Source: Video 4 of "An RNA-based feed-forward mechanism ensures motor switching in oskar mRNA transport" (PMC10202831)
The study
The authors examine how microtubule motors carrying oskar mRNA are regulated in the Drosophila female germline, and what the double-stranded RNA-binding protein Staufen does in this transport. They use genetics, live and ex vivo imaging, and purified components.

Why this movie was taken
It shows a live stage 9 oocyte with stau knocked down by RNAi in the germline; a companion movie (Video 3) shows a control RNAi oocyte. The caption names both genotypes, but assigns stau RNAi to Video 4. oskar mRNA carrying MS2 repeats is labelled by MCP-EGFP (oskMS2-GFP). Signal is rendered in a blue-yellow scale: dim RNA-protein particles (RNPs) blue, bright ones yellow. Two panels show regions of the same oocyte: anterior (left) and posterior (right). Confocal microscopy, stated as 3.3 frames/s, 200 frames; the printed clock runs from 0.0 to 65.7 s. Playback 40 frames/s. Scale bar 5 µm.

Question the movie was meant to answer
How are oskar RNPs distributed, how bright are they, and what movement, if any, can be seen in the anterior and posterior regions when Staufen is depleted?

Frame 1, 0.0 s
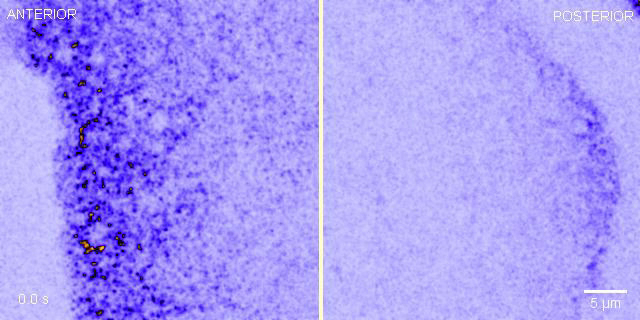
This is a stage 9 oocyte, fed by nurse cells across its anterior face and wrapped by follicle cells. In wild type, dynein, with the adaptors Egalitarian and BicD, brings oskar mRNA in from the nurse cells. Inside the oocyte, many microtubules start at the anterior and lateral cortex, with a slight excess of plus ends pointing posteriorly. Kinesin-1 therefore carries oskar to the posterior pole in a biased random walk, and there the RNA specifies the germ plasm. Staufen binds double-stranded regions of oskar and is needed for this localization; other work indicates that it displaces Egalitarian and so inactivates dynein (PMC10948360). In stau mutants, most oskar is trapped anteriorly, and directed movements are about four times rarer but keep a normal posterior bias (PMC2585615).

With Staufen depleted, oskar RNPs are packed against the anterior cortex. MCP-EGFP marks a dense band of particles there, and their abundance falls off steeply toward the interior. The brightest signals, including elongated clusters several micrometres long, lie close to the anterior margin and probably hold many RNA copies. Small round areas without RNPs are probably yolk or other organelles. The posterior cortex carries only a faint, diffuse crescent, so little oskar seems to have accumulated there. This pattern fits too much minus-end-directed transport, but failed kinesin activity or anterior trapping would look similar; a single frame cannot show movement.

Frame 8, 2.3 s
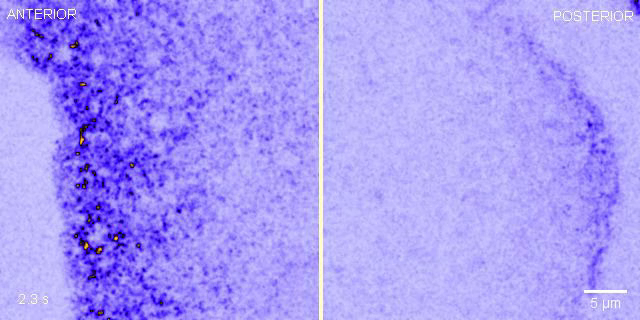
The anterior RNP pool is being held in place over these two seconds. The largest oskar clusters near the anterior cortex keep their positions to within about half a micrometre, including the group lining a round RNP-free space. The RNP-free spaces also stay put, so no bulk cytoplasmic flow is evident. In other work, motor-driven oskar RNPs move at roughly 0.3–0.5 µm/s, so an uninterrupted run would have carried a cluster about a micrometre. These clusters are probably anchored, caught in the dense cortical microtubule network, or pulled by motors that cancel out.

The clusters' outlines break up and rejoin, and small RNPs brighten and fade between moments, but these changes reverse and fit focus shifts or local jiggling. The crowded small RNPs cannot be followed well enough to exclude short runs. The posterior crescent stays faint with no visible gain, and 2.3 s is too short to reveal slow delivery. Retention of oskar at the anterior is supported, but its cause is not resolved.

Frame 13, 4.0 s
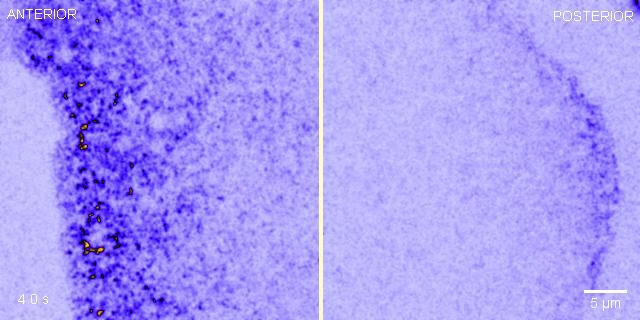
The anterior oskar pool stays locked in place for another 1.7 s, so retention remains the dominant behaviour in this Staufen-depleted oocyte. The elongated cluster beside the anterior cortex and the RNPs around the round RNP-free space keep their positions. Links between the latter form, break and re-form, which argues against lasting fusion.

Deeper in the band, one RNP dims while another about 3 µm away brightens. This could pass for a fast run, but both sites are occupied at the same time, so they are better read as two nearly stationary particles, probably shifting slightly in focus. No clear directed run stands out, though short runs of dim RNPs could be hidden in the crowd.

The posterior crescent remains faint, without visible growth. Anchoring, entanglement and balanced motor forces all remain possible; stationary RNPs alone do not show that dynein is actively pulling.

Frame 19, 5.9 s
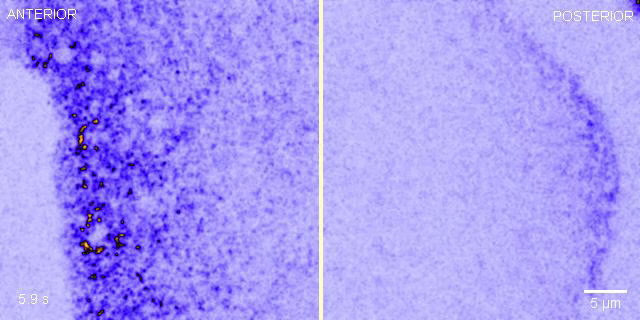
The oocyte still holds its anterior oskar RNPs in place, and the small RNPs now support this as well as the large clusters. Several particles on the interior side of the round RNP-free space fade and reappear at the same sites, within a fraction of a micrometre, over nearly 2 s. Steady motor-driven runs would have carried them away, so they are probably confined and wobbling through the focal plane, although replacement by neighbouring RNPs cannot be excluded. The two deeper RNPs about 3 µm apart also keep their separate positions as they flicker, strengthening the earlier reading that neither made a run.

The elongated cluster near the anterior cortex looks more continuous, but its parts were already there; RNPs settling together or a small focus change would both explain this. The posterior crescent shows no clear gain. The cytoplasm therefore retains anterior RNPs on this timescale, but tethering and opposing motors remain indistinguishable.

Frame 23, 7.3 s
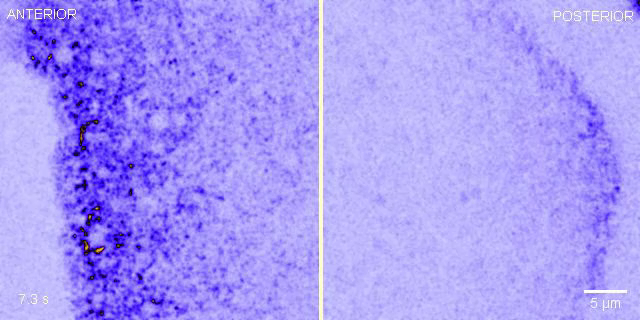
The oocyte keeps its anterior oskar RNPs in place for another 1.4 s, and the two deeper particles give the clearest support. Both are again visible about 3 µm apart at their earlier sites, after flickering separately, so confinement extends beyond the large clusters lining the cortex. The elongated cluster joins a neighbouring RNP into a hook, but that link had already formed and broken within this interval. It therefore reflects jiggling or focus more than lasting assembly.

Farther into the cytoplasm, a faint curved row of RNPs, a few micrometres long, appears only at the end. It could be particles along a microtubule or around an organelle edge; without a traceable approach, it is not evidence of a run.

The posterior crescent shows no sustained gain. Because dim RNPs cannot be tracked reliably, Staufen loss has not been shown to abolish motility, and the cause of anterior retention remains open.

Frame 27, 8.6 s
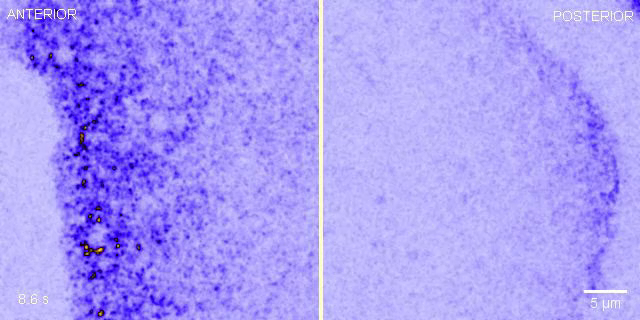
The oocyte keeps retaining oskar RNPs near its anterior cortex, and an isolated particle now shows this more cleanly than the crowded clusters do. This RNP, about 5 µm interior to the round RNP-free space, dims and brightens again at essentially the same spot over 1.3 s. A steady motor run would have moved it by roughly half a micrometre, so it is probably tethered or caught in the cytoplasmic meshwork. The upper of the two deeper RNPs also returns to its site after fading, while the lower one becomes too faint to follow.

The hook beside the cortex separates into a shortened cluster and nearby RNPs, supporting the earlier view that it was not a lasting assembly. The faint curved row deeper in the cytoplasm also disperses almost at once, so it was probably a chance alignment or a structure leaving focus, not a stable track.

The posterior crescent sharpens slightly along the cortex, but within its usual flicker, giving no evidence of oskar delivery.

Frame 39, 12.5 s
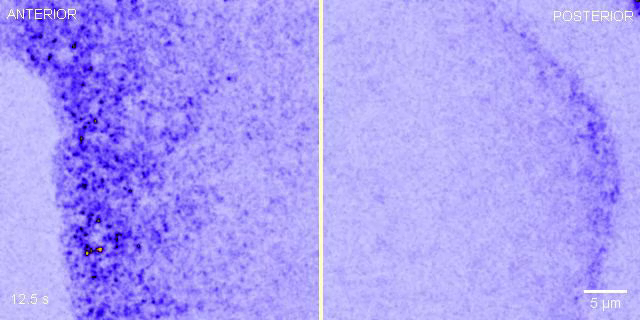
The oocyte keeps its oskar RNPs confined for another 4 s, long enough for a steady motor run to have covered 1–2 µm. The isolated RNP interior to the round RNP-free space fades and returns repeatedly within about 0.2 µm of its site. The two deeper RNPs do likewise: the upper stays put for about 2 s before fading, and the lower, lost earlier, returns where it was. Another RNP, well inside the dense anterior band's interior edge, reappears at one spot over more than 2 s. Confinement is therefore not limited to cortical clusters, pointing to the cytoplasmic meshwork or balanced motors as well as cortical anchoring.

Bright signal drops by the end, and the elongated cortical cluster shrinks to small remnants. No RNPs are seen leaving, so focus drift or bleaching is likelier than RNA release. The posterior crescent shows no clear gain, though crowding could still hide dim, short runs.

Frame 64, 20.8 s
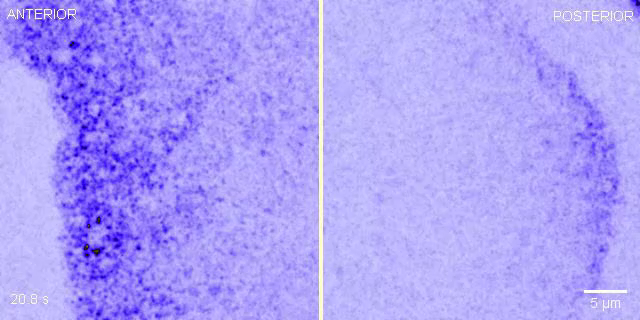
The Staufen-depleted oocyte keeps its anterior oskar RNPs in place through another 8 s, long enough for an unbroken motor run to have covered roughly 2.5–4 µm. The clusters lining the round RNP-free space stretch, split and rejoin but remain at the same rim positions. The RNP on its far rim fades and returns there, and the isolated RNP farther inside is seen again, dimmer, near its original site. Such persistence favours durable tethering or entanglement. Balanced motors remain possible, though a sustained tug-of-war would probably produce larger back-and-forth excursions.

At the posterior cortex, one brighter RNP flickers but recurs within about 0.25 µm of the same place through the whole interval, where signal has been present since the first frame. The little oskar present there may therefore be held locally, but no RNP is seen arriving and the crescent does not grow.

The anterior band dims without spreading inward, so bleaching or focus drift remains likelier than RNA release. Brief runs by dim RNPs still cannot be excluded.

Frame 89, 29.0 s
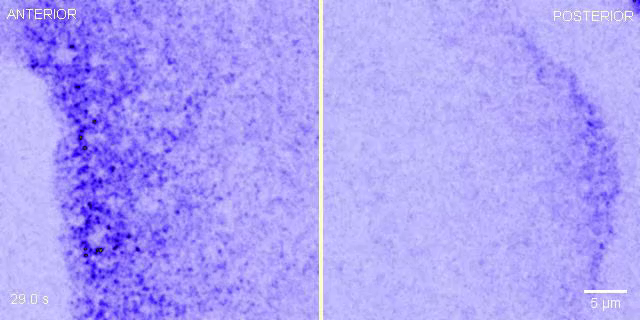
The oocyte continues to hold oskar RNPs at the anterior, and the site of the earlier elongated cortical cluster shows this again. Where the cortex bends, two bright RNP signals about 1.3 µm apart stand out by 25.1 s. They lie where that cluster lay during the first 12 s, beside the same small RNP-free area, and weaker signal remained at both sites in between. They occupy nearly the same places at 29.0 s, even though the deeper one fades for a moment. Around the round RNP-free space, signals on the cortical and lower rims also recur within about half a micrometre, so this rim still holds them after 29 s.

The bright pair has no traceable approach from the interior. RNPs already there probably came back into focus, though dynein-driven arrival from nearby cannot be excluded. The band as a whole stops dimming over these 8 s, interior side included. Steady bleaching would have continued, so part of the earlier loss was probably a focal shift. No anterior-directed stream is seen.

The posterior crescent shows no sustained gain, so there is still no evidence that the anterior pool supplies it.

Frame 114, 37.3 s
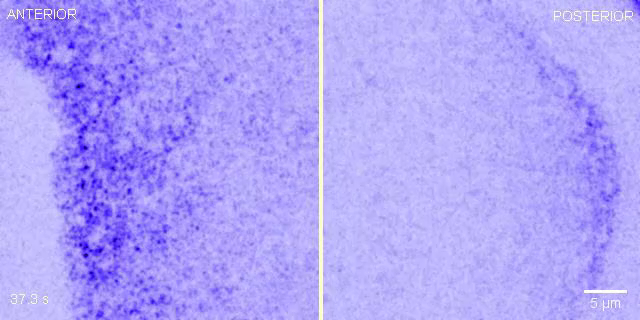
The oocyte still retains its anterior oskar RNPs, and two sites have now held RNPs since the movie began. The bright cortical pair sits where the elongated cluster lay at the start. Its deeper member stays within roughly 0.2 µm for another 8 s, even as it dims, whereas an unbroken motor run would have covered 2.5–4 µm. The isolated RNP interior to the round RNP-free space also keeps its place, about 0.3 µm from where it was first seen. The pair's other member stretches into a short arc beside an RNP-free area, then contracts near its original place, as expected if neighbouring RNPs jostle around an organelle. RNPs also recur on the rim of the lower RNP-free space. Stable binding to cortex or cytoskeleton, or tight caging, explains this more simply than constantly competing motors.

A straight row of RNPs appears briefly deeper in the band. It might trace a microtubule, but no particle can be followed along it.

The brightest anterior signals fade without the band spreading inward, and the posterior crescent does not gain, so bleaching or focus drift remains likelier than RNA release.

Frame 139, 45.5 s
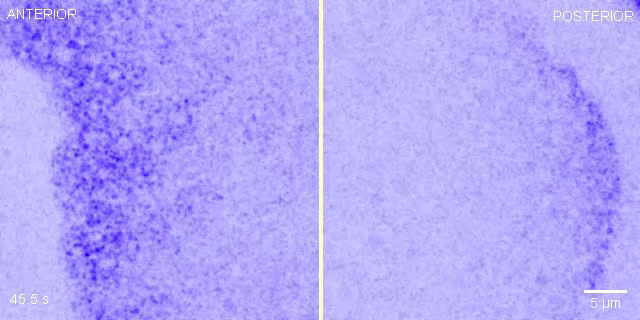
The oocyte is still holding its anterior oskar RNPs in place, now past 45 s. On the rim of the round RNP-free space near the cortex, two RNP signals about 1.6 µm apart brighten sharply by 39.9 s. Both sites were already occupied at 37.3 s and no particle approaches, so RNPs already there probably came into focus, rather than new oskar being delivered. One member soon fades; signal at the other recurs within about 0.2 µm through 45.5 s, although exchange with a neighbouring RNP cannot be excluded.

The band's interior edge tells the same story on a larger scale: two RNP-rich lobes and the sparser gap between them keep their shape, arguing against cytoplasmic flow or net inward movement of the pool. Tethering or caging remains the simpler explanation, though runs by dim RNPs could still be missed.

The anterior signal weakens without spreading inward, while the posterior crescent shows no sustained gain, consistent with bleaching or focus drift rather than transfer of oskar.

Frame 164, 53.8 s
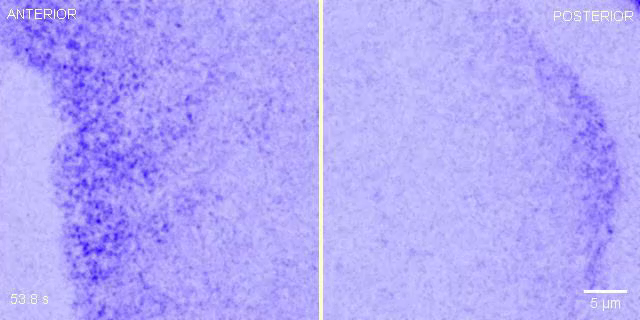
The oocyte keeps the anterior oskar pool in the same shape for another 8 s, its two RNP-rich lobes and sparser gap unchanged, so there is still no net flux toward the interior. An RNP at the interior edge of the upper lobe stands out at 52.5 s, but signal was already present at that site at 45.5 s and is still there at 53.8 s, within about 0.2 µm. It was therefore probably a resident particle returning to focus. A brighter spot nearer the cortex at 49.5 s likewise recurs at 52.5 s.

The crowded band behaves the same way as these single sites. Of the RNPs seen there at 45.5 s, about 45% have an RNP within roughly a quarter of a micrometre of the same place at 53.8 s, against about 10% expected by chance. Much of the pool is therefore confined, or sites refill as fast as they empty; short runs by a minority remain possible.

The band also nearly stops dimming, unlike in the previous 8 s, which fits an earlier focal shift better than steady bleaching. The posterior crescent sharpens at 46.9 s, then looks broader and more diffuse by the end, without sustained gain. That fits focus change better than oskar arriving or detaching.

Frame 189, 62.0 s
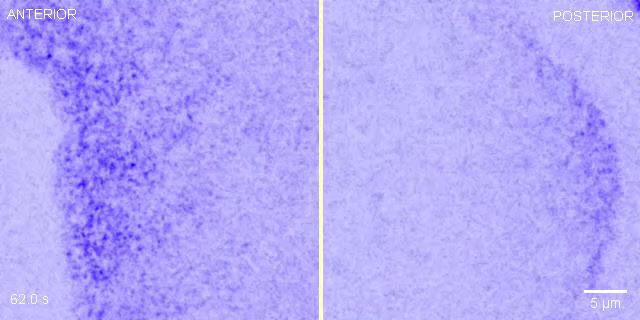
The oocyte goes on holding its oskar RNPs near the anterior, and the band's sparse interior side now gives a cleaner test than its crowded core. One RNP roughly 15 µm from the cortex stands out at 53.8 s, shows again at about 59 s and is distinct at 62.0 s, each time within about 0.3 µm of the same site. With fewer neighbours to take its place, this is probably a single confined particle, though it was not visible continuously.

The RNP at the upper lobe's interior edge, noted earlier, also recurs through this interval. At 62.0 s the brightest signal there lies nearly 2 µm away, on the cortical side. This could pass for a fast dynein run, but weaker signal remains at the original site and the new one was already faintly occupied. Two resident RNPs changing brightness are therefore likelier.

The band's two lobes and the gap between them persist with almost no further dimming and no visible inward spread. The posterior crescent varies in sharpness without sustained gain, so there is still no sign of oskar delivery.

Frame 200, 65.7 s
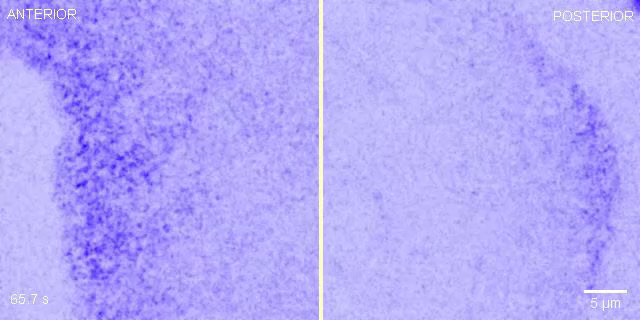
The oocyte ends the movie with its oskar RNPs still confined near the anterior, and the two sites about 2 µm apart at the upper lobe's interior edge still look like separate resident RNPs. They brighten in alternation, and near 64 s the stronger signal switches between them in about 0.3 s. One particle would need roughly 6 µm/s, more than ten times the usual motor speed, so two RNPs flickering through focus are likelier. The sparse-side RNP, about 15 µm from the cortex, also keeps its site within about 0.3 µm to 65.7 s.

The posterior crescent stays faint without sustained gain. Over 66 s, the Staufen-depleted oocyte shows anterior retention and no detectable net delivery. More than a quarter of the RNP sites occupied in the band at the start have an RNP within a quarter of a micrometre at the end, about three times the chance level. Excess dynein activity could have built this pool earlier, but the movie does not show that, and dim, short runs remain possible.

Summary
Nurse cells supply oskar mRNA to the oocyte by dynein. In wild type, kinesin-1 then carries it along weakly polarized microtubules to the posterior pole, with Staufen bound to the RNA. In this Staufen-depleted oocyte, oskar RNPs start concentrated along the anterior cortex, the brightest of them in clusters, while the posterior cortex has only a faint crescent (0.0 s). The RNPs largely keep their places. An elongated cortical cluster dims after about 12 s, and bright RNPs reappear at the same site by 25.1 s; signal around one round RNP-free space recurs on the same rim (0.0–45.5 s). Across the band, about half the RNP sites are occupied again 8 s later, against about one in nine by chance. The brightest signals fade, but the band persists as two RNP-rich lobes to 65.7 s, and the posterior crescent shows no gain. The band loses about half its brightness in steps, with pauses, without spreading inward, while the crescent loses only about a fifth. Bleaching plus a focal shift at the anterior is likelier than RNA release. The system shows retention without detectable net delivery; tethering, caging, balanced motors and local exchange remain possible.

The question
The movie answers clearly on distribution and only partly on movement. Oskar RNPs are dense at the anterior cortex, thin out toward the interior, and form only a weak posterior crescent (0.0, 20.8, 65.7 s). The brightest RNPs are anterior, most evident at 0.0 and 5.9 s; in the companion control oocyte they lie at the posterior cortex. Visible changes here are mostly local flicker, jiggling and apparent splitting or joining. No directed run could be traced in either region, and in the sparse anterior interior, runs at 0.4–0.9 µm/s were no commoner than chance over the first 40 s, whereas the control oocyte showed an excess. RNPs also hold their places longer here than in the control's anterior region. This is one oocyte of each kind, and rare, dim or short runs could be missed. In stau nulls, earlier work found most oskar trapped anteriorly and directed runs about four times rarer, but with normal speed and posterior bias (PMC2585615). Excess dynein activity is not shown directly here.

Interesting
First, bright RNPs line a round RNP-free space (5.9, 20.8 s). Oskar RNPs may associate with an organelle or simply be crowded against it. The arrangement is fairly certain, binding is not. Co-imaging yolk, lipid droplet and endosome markers, with RNP tracking, would test this.

Second, a faint posterior crescent persists throughout and contains RNPs that keep their places; one recurs at the same site from the start past 20.8 s. It is probably the trace of oskar that reaches the posterior transiently even in stau mutants (PMC2585615), although incomplete knockdown could add to it. I am confident it persists, but not of its source. Staufen staining, a stau null, smFISH, and photobleaching the crescent to look for recovery would separate these.

Third, the anterior pool keeps two lobes with a sparser gap, near a bend in the cortex (45.5, 65.7 s). Local differences in microtubule density or in cortical anchoring might shape it, though a tilted optical section could do the same. My confidence is low. Z-stacks with microtubule and Patronin markers, then acute microtubule depolymerization or dynein inhibition, would test it.

